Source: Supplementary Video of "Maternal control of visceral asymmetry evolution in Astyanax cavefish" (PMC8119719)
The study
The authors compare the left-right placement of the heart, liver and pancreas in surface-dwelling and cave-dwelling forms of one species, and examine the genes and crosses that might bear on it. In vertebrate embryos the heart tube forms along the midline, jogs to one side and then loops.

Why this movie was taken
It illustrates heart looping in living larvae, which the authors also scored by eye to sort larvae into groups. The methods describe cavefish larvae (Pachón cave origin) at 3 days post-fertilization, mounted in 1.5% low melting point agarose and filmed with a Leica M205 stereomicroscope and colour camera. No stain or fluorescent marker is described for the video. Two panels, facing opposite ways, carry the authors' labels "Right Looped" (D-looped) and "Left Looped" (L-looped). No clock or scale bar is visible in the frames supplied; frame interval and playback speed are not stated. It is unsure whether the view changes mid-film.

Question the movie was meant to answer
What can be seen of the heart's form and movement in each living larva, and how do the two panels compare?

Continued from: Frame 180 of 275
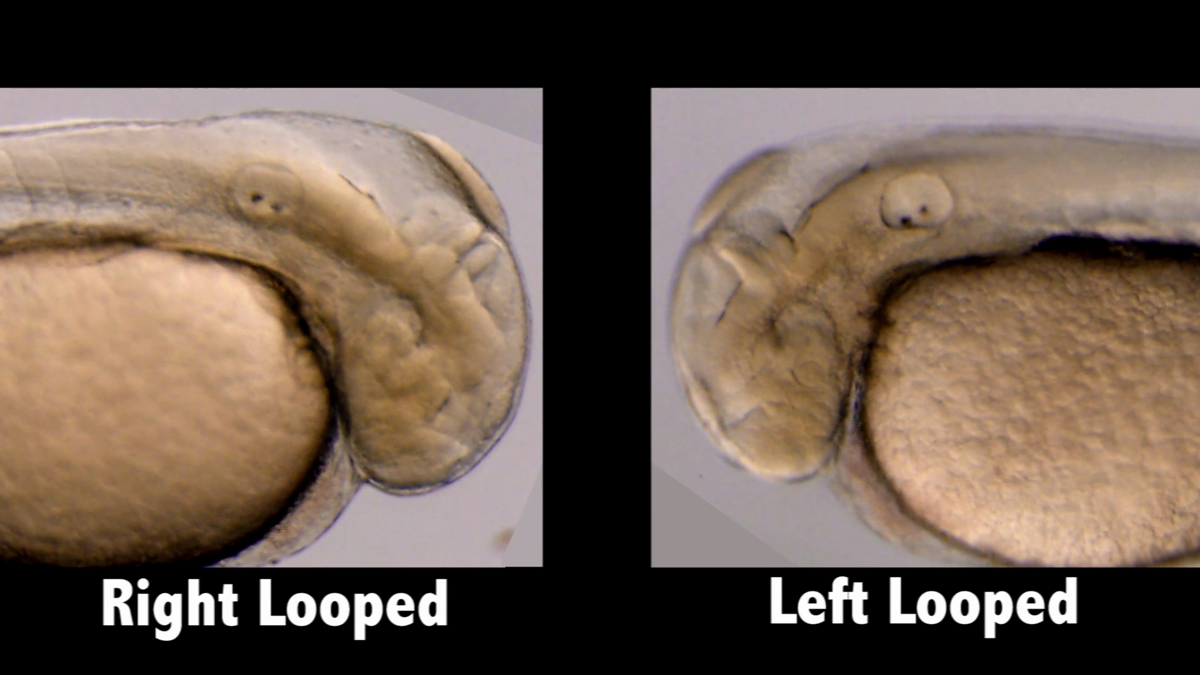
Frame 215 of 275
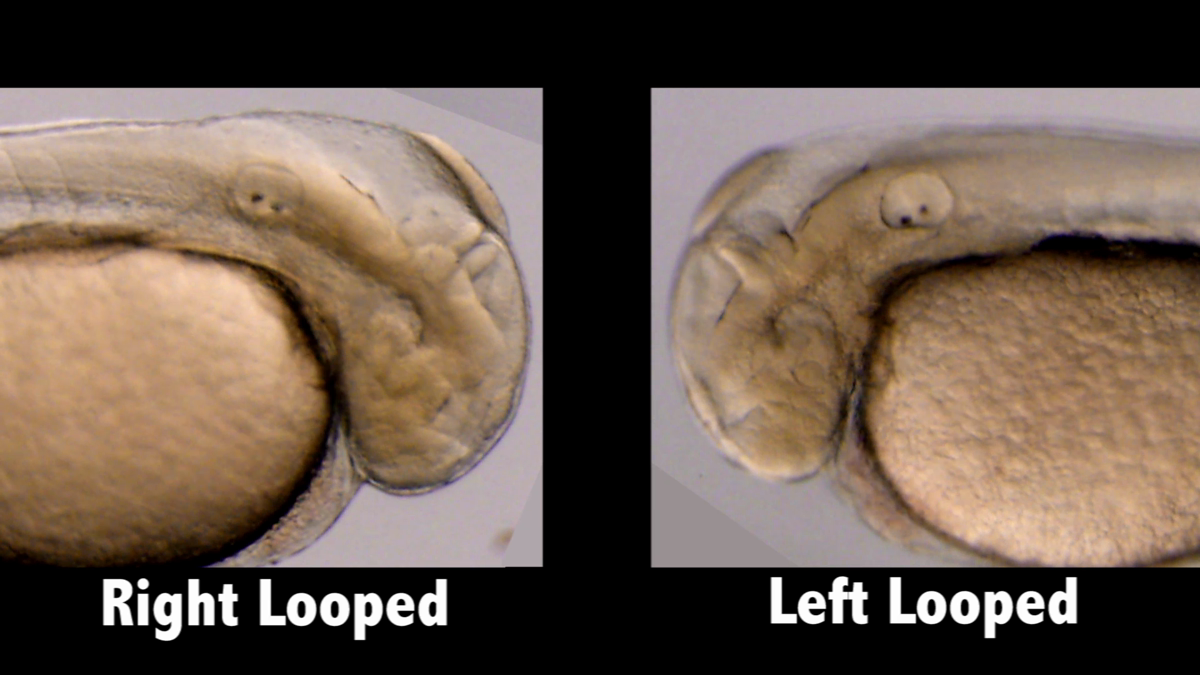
The right-looped heart empties three times here, near frames 187, 201 and 213, with full refilling in between. These are the beats of frames 42 to 77 replayed. The small ring widens into a clear loop over the front of the yolk, shrinks to a stub, fills to a wide ring, collapses, and reaches a wide loop once more before the last stub. The spacing of 14 and then 12 frames is genuinely shorter, in frames, than the 19 of the opening beat, so the shortening is not a missed collapse. Muscle contraction and venous refilling still explain the motion best.

Curved outlines on the head side of the yolk margin are dark and plain after each collapse and weaker as the chamber fills, so a neighbouring part of the heart probably moves with every beat.

In the left-looped larva, the pouch swells over the front of the yolk near frame 188, thins to a dome by about frame 199, is gone from about frame 203, and is back by the end, while the ear stays still. This is one pouch cycle while its partner empties three times, and the shortened left-looped cycle again coincides with shortened beats on the right.

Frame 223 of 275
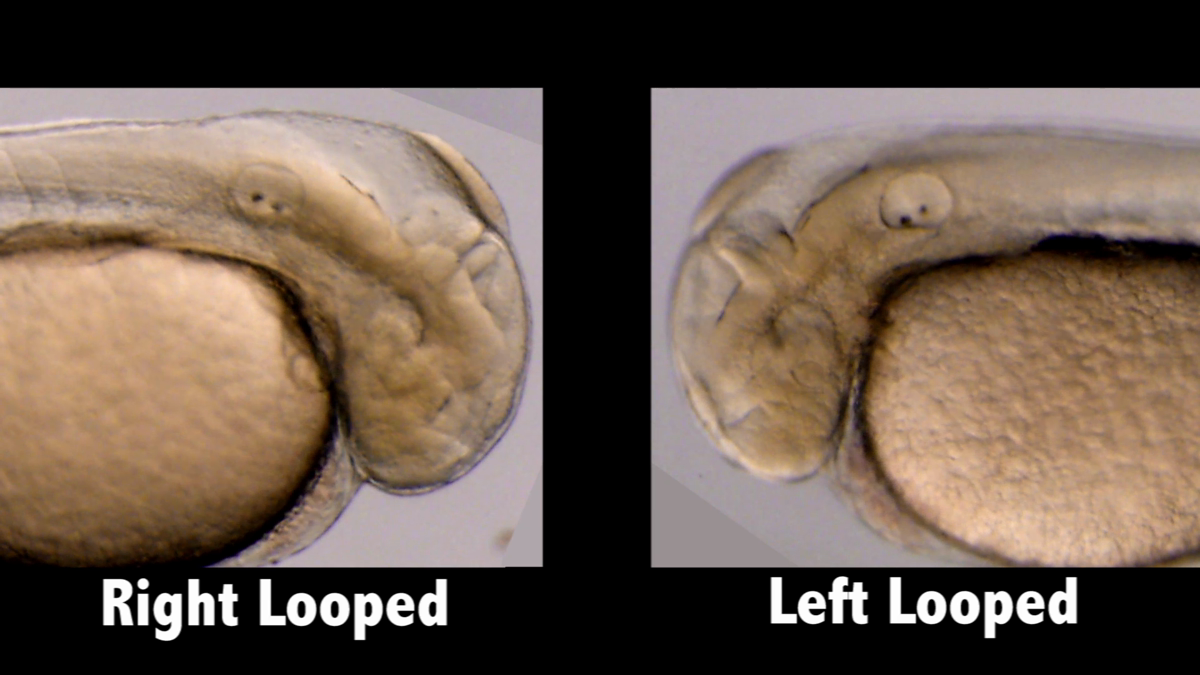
The right-looped heart goes through one uninterrupted filling phase, a replay of frames 77 to 85. Its visible chamber begins as a stub at the front margin of the yolk, bows out slightly, and over eight frames opens into a clear ring, with a faint outline continuing dorsally along the yolk. Most of the rounding comes in the second half, as in the refillings near frames 42 and 71, so the shape sequence is more repeatable than the number of frames it takes. Relaxed muscle stretched by returning blood remains the likeliest cause. Curved outlines on the head side of the margin are plainest while the chamber is small and less distinct once the ring opens, as after the other collapses, which fits a neighbouring chamber moving in alternation without proving it.

In the left-looped larva, the brownish pouch stays at the front of the yolk for about five frames, then fades and is gone by the end while the ear holds still. A chamber probably emptied or swung away from the yolk there, as in its earlier withdrawals.

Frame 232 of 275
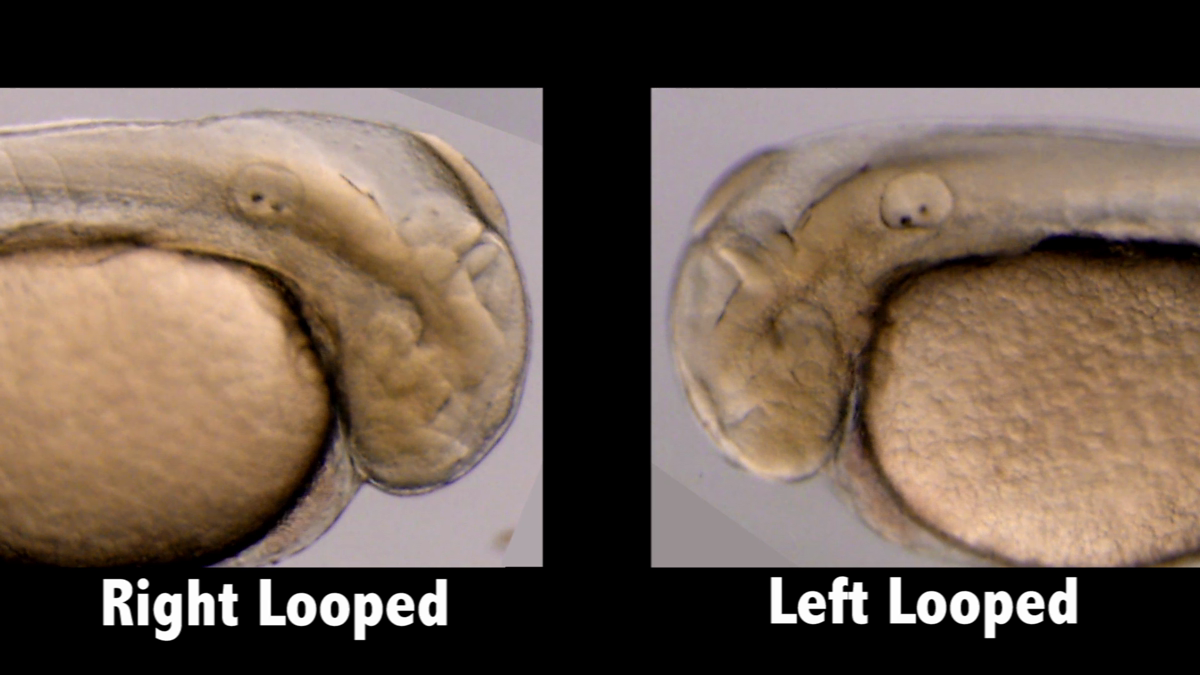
The right-looped heart empties abruptly and then starts to refill, repeating frames 85 to 94. The clear ring at the front of the yolk collapses to a short stub within two frames, stays small for about four more, then bows out and is a small ring again by the end. The first ring was late in filling and the last is early, so these nine frames cover only part of a beat. Contracting muscle expelling blood, followed by relaxation and venous filling, would probably give this fast fall and slower rise. The fainter, narrower final ring is a chamber still filling.

Curved outlines on the head side of the yolk margin are again plainest while the chamber is small, which fits a neighbouring chamber filling in alternation.

In the left-looped larva, the fold at the dorsal end of the yolk margin darkens into a sharp arch, and the pouch begins to shade the yolk again in the last two frames. Its return starts as the right-looped chamber refills, but the two hearts are not otherwise linked.

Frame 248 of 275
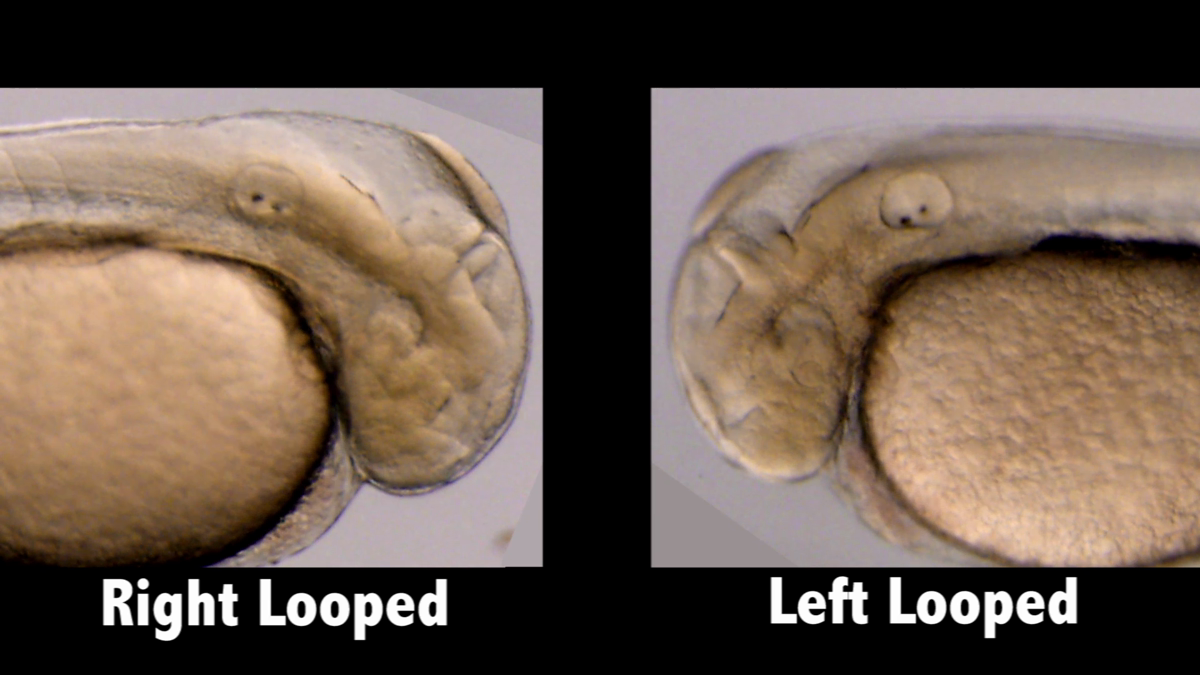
The right-looped heart finishes filling, empties and begins to refill, as it did at frames 94 to 110. Its visible chamber goes from a faint ring at the front of the yolk to a clearer one, then reaches a longer loop ventrally by frame 240. It collapses to a stub within about two frames, stays small for a few more, and is reopening as a faint ring at the end. Slow venous filling and rapid muscle contraction remain the likeliest cause.

This collapse comes about 16 frames after the one near frame 225, with none between. The curved outlines on the head side are strongest just after it, as after the other collapses.

In the left-looped larva, the pouch is out over the yolk from about frame 233. It is angular at first, becomes smooth and full by frames 242 to 246, and withdraws within about three frames near frame 247. This is the clearest view of its cycle: fold, angular pouch, smooth pouch, withdrawal. A chamber filling and then emptying would explain that order, though movement in and out of view could contribute.

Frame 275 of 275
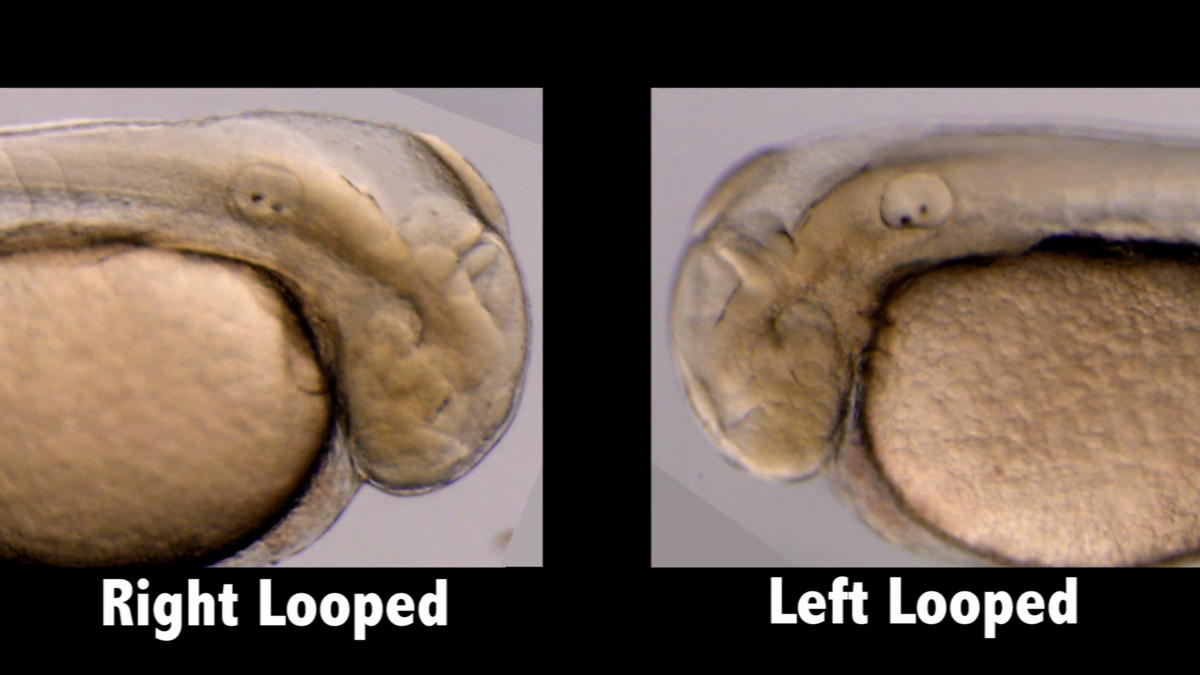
The right-looped heart completes one beat and refills again, in the same frames shown from 110 to the end of the first run. Its visible chamber grows from a faint ring to a clear one, extends ventrally into a longer, open loop by frame 257, collapses to a short stub within about two frames, then repeats the sequence. The longest loops fall near frames 240, 257 and 275, so this stretch has cycles of about 16 to 18 frames. Over the single run of footage the spacing between collapses varies from 12 to 19 frames, so this steadiness is local.

Venous filling and faster muscle contraction remain the likeliest cause, although displacement by a neighbouring chamber could contribute. The chamber's identity stays open.

The left-looped larva's pouch has just withdrawn, and its fold slowly darkens into an arch while the yolk surface stays bare to the end. Both hearts are therefore seen to cycle, the left-looped pouch about once for every two beats of its partner in this footage, while looping direction still rests on the labels.

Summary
The heart lies between head and yolk, where muscle contraction expels blood and returning blood refills the relaxed chamber. In the right-looped larva, one thin-walled chamber beats throughout. It grows from a stub at the front yolk margin to a ring and then a longer loop, and collapses within two to four frames, faster than it fills. In the left-looped larva, a brownish pouch at the same margin also cycles: a fold darkens, the pouch swells over the yolk, then withdraws. It is out in frames 1–16, about 51–63, 74–82 and 93–108. The footage restarts at frame 139, with even the drifting blood cells repeating, so later beats are the same ones seen again. In the single run, the right-looped chamber collapses eight times, 12 to 19 frames apart (mean about 15), and the left-looped pouch withdraws four times, on average about 31 frames apart. Both cycles are long at the start and shorter in the middle, which suggests uneven playback. Ear and brain stay still in both larvae. Neither heart's atrium and ventricle could be told apart.

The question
Partly. Both larvae have a repeatedly moving heart: in the right-looped one a stub in frame 66, small ring in frame 71 and long loop in frame 118; in the left-looped one a pouch in frames 1, 55, 79 and 106 but not in 24, 66 or 118. The left-looped pouch completes roughly one cycle for every two beats of its partner. That is a difference in heart rate only if both panels share one recording speed and each view shows every beat, which I could not establish. I could not verify either looping direction, because neither panel shows both chambers side by side; direction rests on the authors' labels. No beats per minute can be given without a frame interval.

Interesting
The left-looped pouch cycles half as often as the right-looped chamber. This could be a slower heart, a different chamber or viewing depth, or panels recorded at different speeds. Confidence in the ratio is moderate, in its meaning low. Filming several larvae of each class at one known frame rate and temperature would test it.

Tissue on the head side of the right-looped chamber darkens and shows curved outlines after every collapse, while nearby head and yolk show no such rhythm. A neighbouring chamber filling as this one empties would do that, though the whole heart may tilt. Confidence is moderate. High-speed imaging with a cardiac muscle reporter would separate the two and name the chambers.

Both heads curve tightly over a large yolk, which looks younger than I would expect at 3 days. In zebrafish, looping has placed the chambers by 48 hours (PMC8354640), and related cavefish work scored it at about 2.5 days (PMC11273321). An earlier or delayed stage could therefore leave looping incomplete. I am moderately confident of the form but unsure of the cause. Staging timed siblings and filming daily would test it.

